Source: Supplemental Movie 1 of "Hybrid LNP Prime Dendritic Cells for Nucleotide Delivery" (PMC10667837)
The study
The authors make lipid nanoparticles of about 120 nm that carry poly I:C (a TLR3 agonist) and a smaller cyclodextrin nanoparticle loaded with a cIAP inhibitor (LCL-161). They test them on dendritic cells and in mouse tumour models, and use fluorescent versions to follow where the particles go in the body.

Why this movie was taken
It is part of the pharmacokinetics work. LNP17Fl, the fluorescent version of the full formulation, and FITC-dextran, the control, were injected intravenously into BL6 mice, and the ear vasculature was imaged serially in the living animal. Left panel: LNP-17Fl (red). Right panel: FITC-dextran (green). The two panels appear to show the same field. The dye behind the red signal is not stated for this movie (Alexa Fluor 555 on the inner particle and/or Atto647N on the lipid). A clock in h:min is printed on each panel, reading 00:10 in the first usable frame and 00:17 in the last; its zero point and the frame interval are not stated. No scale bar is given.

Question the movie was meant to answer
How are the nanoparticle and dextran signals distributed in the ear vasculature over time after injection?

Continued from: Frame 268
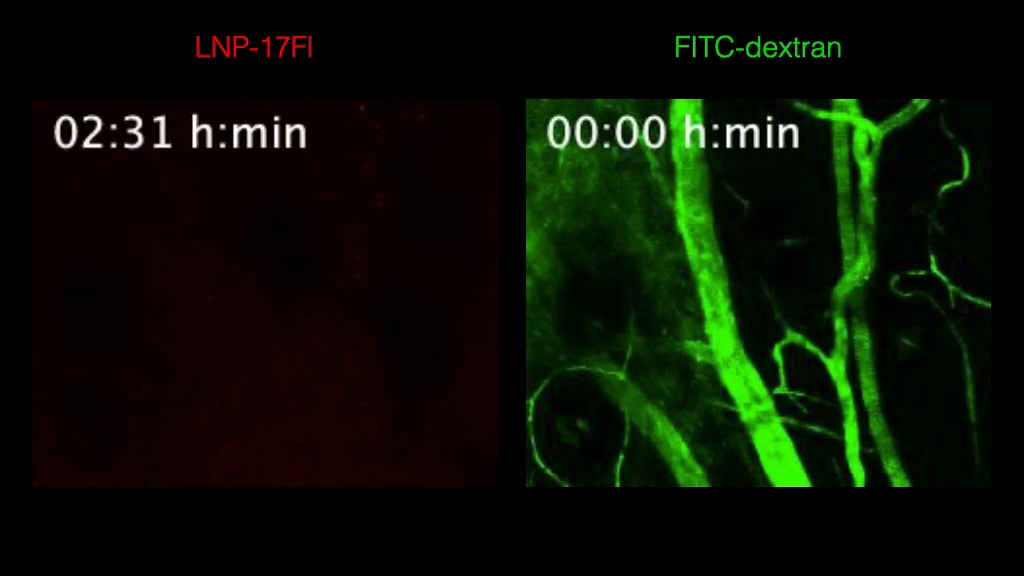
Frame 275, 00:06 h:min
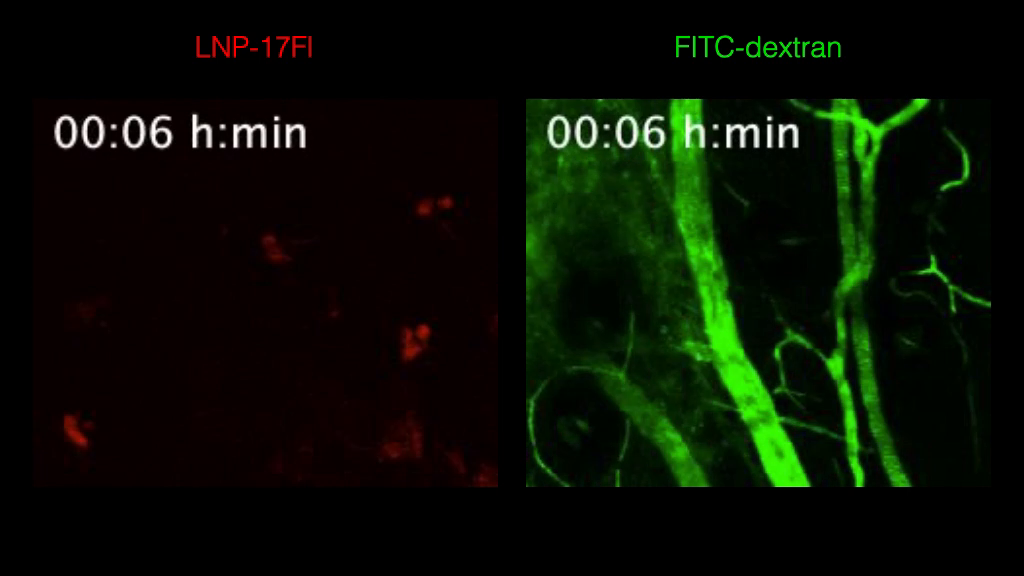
The skin vessels carry FITC-dextran but no visible LNP-17Fl from 00:00 to 00:06, so this restart supplies the pre-particle baseline I lacked. Dextran was probably injected first, and LNP-17Fl reached the blood between 00:06 and 00:10. The first capillary changes I described therefore came soon after particle arrival, in capillaries that already held dextran.

The gland-like patches already glow without particles in plasma, which establishes autofluorescence as their main source. The specks along the upper paired vessel are absent here, so they probably came from LNP-17Fl. The tissue between vessels is also black in the LNP channel, as dark as the follicles, although detection was probably higher before the 00:25 step. The diffuse dermal signal that later stood out around dark follicles therefore arose after LNP-17Fl was given. Accumulation of particles or shed dye is its likeliest source, although a change of focal plane could contribute.

Upper-left dextran haze predates the particles, so LNP-17Fl did not cause it. The right-hand hairpin already thins before LNP arrival, suggesting that intermittent capillary flow does not require the particles. The row of dextran grains beside the trunk is still missing or barely above haze, which strengthens the case for gradual uptake.

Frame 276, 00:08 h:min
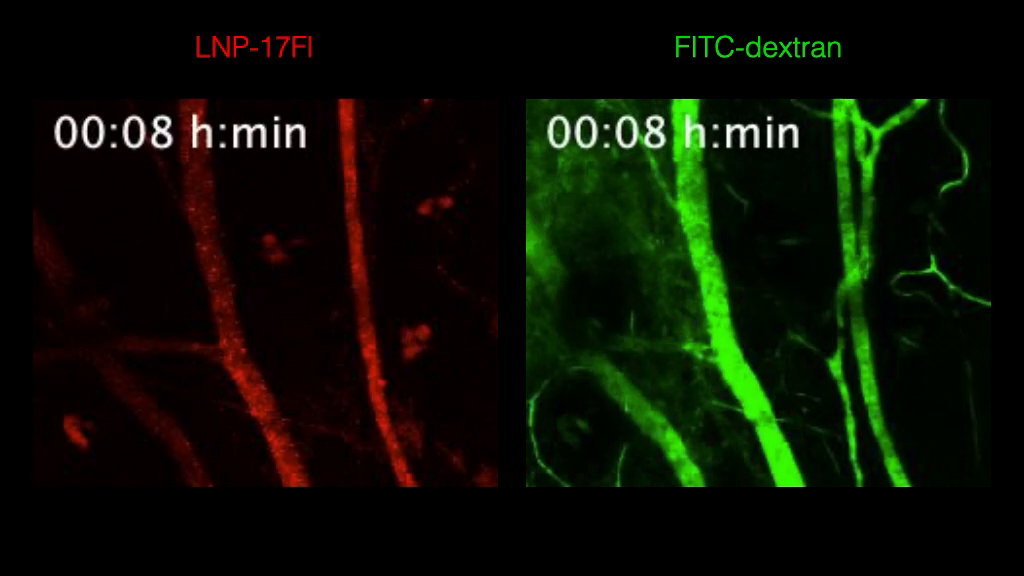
LNP-17Fl enters the ear circulation between 00:06 and 00:08, narrowing my arrival window. The gland-like patches do not brighten as the vessels fill, so particles in plasma, not a detection change, explain the new signal.

The vessels fill unequally. One of the paired vessels is brightest, the wide trunk and its side branch are dimmer, and the capillaries are barely marked. The other paired vessel, with the forked junction, shows almost no LNP although dextran fills it. A first pass would do this: the bright vessel is probably the arteriole, and its companion a venule still draining particle-free blood. A slow injection could prolong this phase.

The trunk already looks grainy, so some specks may be particle clusters or cell-bound particles from the start, though detector noise could contribute. LNP forms no haze outside vessels. Dextran fades from the small loop and part of the follicle ring, as in later intermittent flow or slight focus drift.

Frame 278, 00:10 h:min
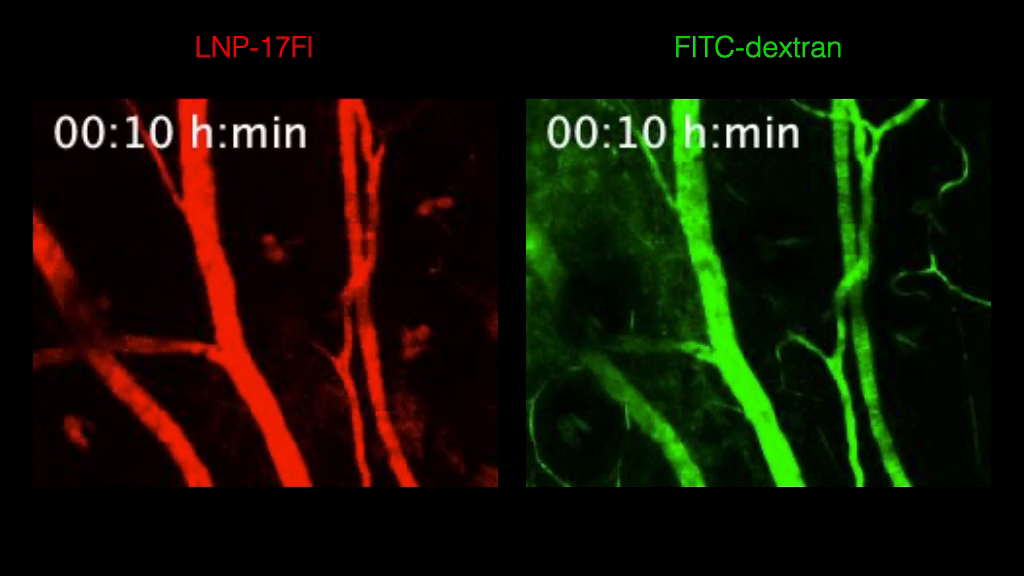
The blood now carries LNP-17Fl through the venous side of the ear too, completing the arrival seen at 00:08. The wide trunk goes from dim and grainy to saturated, and the forked companion vessel, nearly free of LNP two minutes ago, fills along its length. This order strengthens the arteriole-then-venule reading. Transit through skin normally takes seconds, so the lag probably reflects an injection still in progress, or sequential scanning through depth. The gland-like patches stay unchanged, so more particles in plasma, not higher gain, explain the rise.

The capillaries lag behind. Dextran extends into the curved tributary of the lower companion vessel, where LNP marks only the stub, and the small loop and hairpin hold dextran with little LNP. Slow capillaries may still hold dextran-only plasma from before the particles arrived, which explains the weak capillary LNP in the same 00:10 image at the start. Saturation hides any trunk specks. LNP forms no visible haze outside vessels.

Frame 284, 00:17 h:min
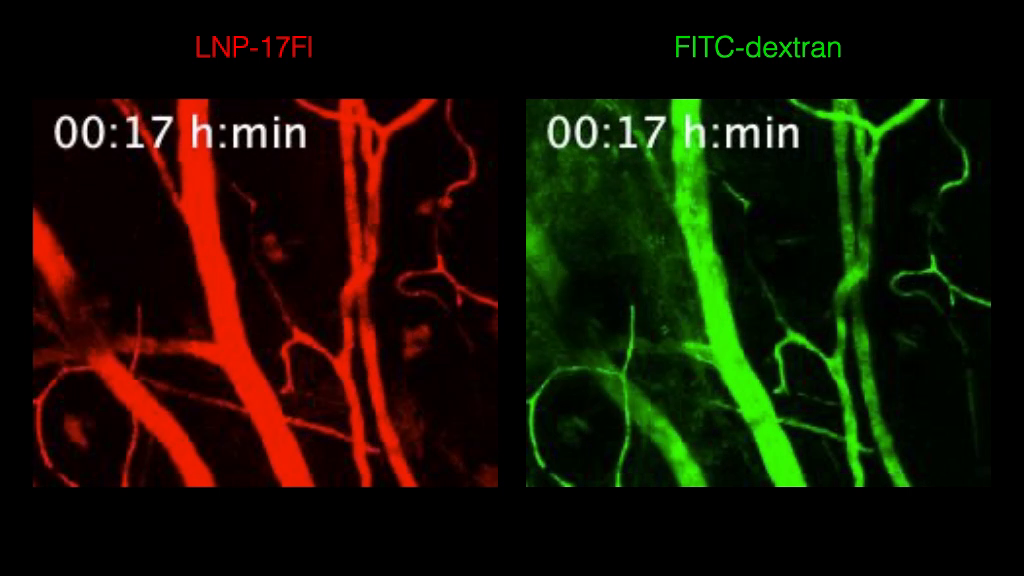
The LNP-17Fl particles now move from the large vessels into the skin's capillaries, and they reach different ones minutes apart. By 00:12 they mark the small loop and hairpin beside the paired vessels and extend into the curved tributary. The fine vessel crossing the trunk follows at about 00:13, part of the follicle ring at 00:15, and the rest of the ring with its upright segment by 00:17.

Dextran already outlined the hairpin, much of the ring and part of the upright segment at 00:10, so focus drift alone would not explain their late LNP signal. From 00:10 to 00:17 dextran in them only about doubles, while LNP rises from background to a bright line. Slow or intermittently stalled capillaries, in which older dextran-only plasma is gradually replaced, fit better. A slight depth offset between channels could add to the lag.

Drift or returning flow probably still contributes: dextran in the ring sharpens while the paired vessels dim, and both tracers gain the small loop and the thin descending link together. LNP-17Fl stays within crisp vessel borders, without visible leakage.

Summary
Ear-skin arterioles feed capillaries around hair follicles, and venules drain them; plasma carries both tracers while red cells exclude them. FITC-dextran already fills the vessels at 00:00, whereas LNP-17Fl is absent until 00:06. The particles first appear by 00:08, brightest in one paired vessel (probably the arteriole), and fill the larger vessels by 00:10. They reach the hairpin by 00:13 and the follicle ring by 00:17, although dextran was already there, so slow capillaries exchange their plasma late.

At 00:25 the LNP channel alone, gland autofluorescence included, drops by about half in one step: a detection or display change, not clearance. Both tracers then fall, LNP-17Fl faster. The trunk is faint by 01:13 and almost indistinguishable from skin by 01:55, leaving mostly specks, while dextran still defines vessels. Meanwhile a diffuse LNP signal builds in the dermis, about threefold from 00:25 to 01:34, sparing the follicles. Dextran background doubles by about 01:15, then ebbs. Liver and spleen macrophages probably remove most particles, outside this field. Individual capillaries repeatedly lose and regain tracer. Focus or detection changes contribute, especially near 02:31.

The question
The movie answers this partly. LNP-17Fl first distributes with dextran through trunks, paired vessels and capillaries, with crisp borders at 00:17. After 00:25 its trunk signal relative to dextran, with tissue background subtracted, falls about fivefold by 01:55. A focus loss shared by both channels would not do this, so the particles leave plasma faster. Part of the early decline, however, is shared by dextran.

Outside the vessels, no single leaking front is seen, but the dermal background rises in both channels. Tissue at the LNP baseline was as dark as the follicles, so slow accumulation of particles or shed dye is likely, with focal drift as the main alternative.

Early saturation, the 00:25 step, unknown dextran size and uncertain display scaling prevent a reliable half-life. The tracers seem to have been injected at different times. One ear field cannot show organ uptake, and dye signal does not prove intact particles.

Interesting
1. LNP specks persist at fixed sites along the upper paired vessel and its junction from about 01:00, dimming but still visible at 02:31, and are absent before LNP arrival. Larger LNP-bright bodies pass at 02:00. Endothelium or adherent leukocytes may retain particles. I am fairly confident of retention, but not of the cell type. Labelling CD31, Ly6G and monocytes, with fast imaging, would test this.

2. The dermis gains LNP-channel signal while plasma loses it. Skin vessels normally hold back dextrans of 70 kDa or more for at least an hour (PMC4368817), so the matching dextran rise suggests small dextran, raised permeability or a focus change. Confidence is moderate for a real LNP-related rise, low for its route. Z-stacks, a vehicle control and separate labels on lipid and inner particle would separate these causes.

3. Dextran-bright grains beside the trunk are nearly absent at 00:00 and brighten steadily for two hours while plasma dextran falls, without clear LNP counterparts. Perivascular macrophages in mouse ear take up large dextran from blood and become visible within hours (PMC4961461). Confidence is moderate to high that this is uptake, moderate for the cell type. CD206 or CD64 labelling and macrophage depletion would test it.

4. The arch over the trunk and the right-hand capillaries switch between filled, beaded and empty. Arteriolar tone or red-cell and leukocyte plugging could redirect flow. Some switching precedes LNP, so particles are not required; confidence is moderate because focus also shifts.

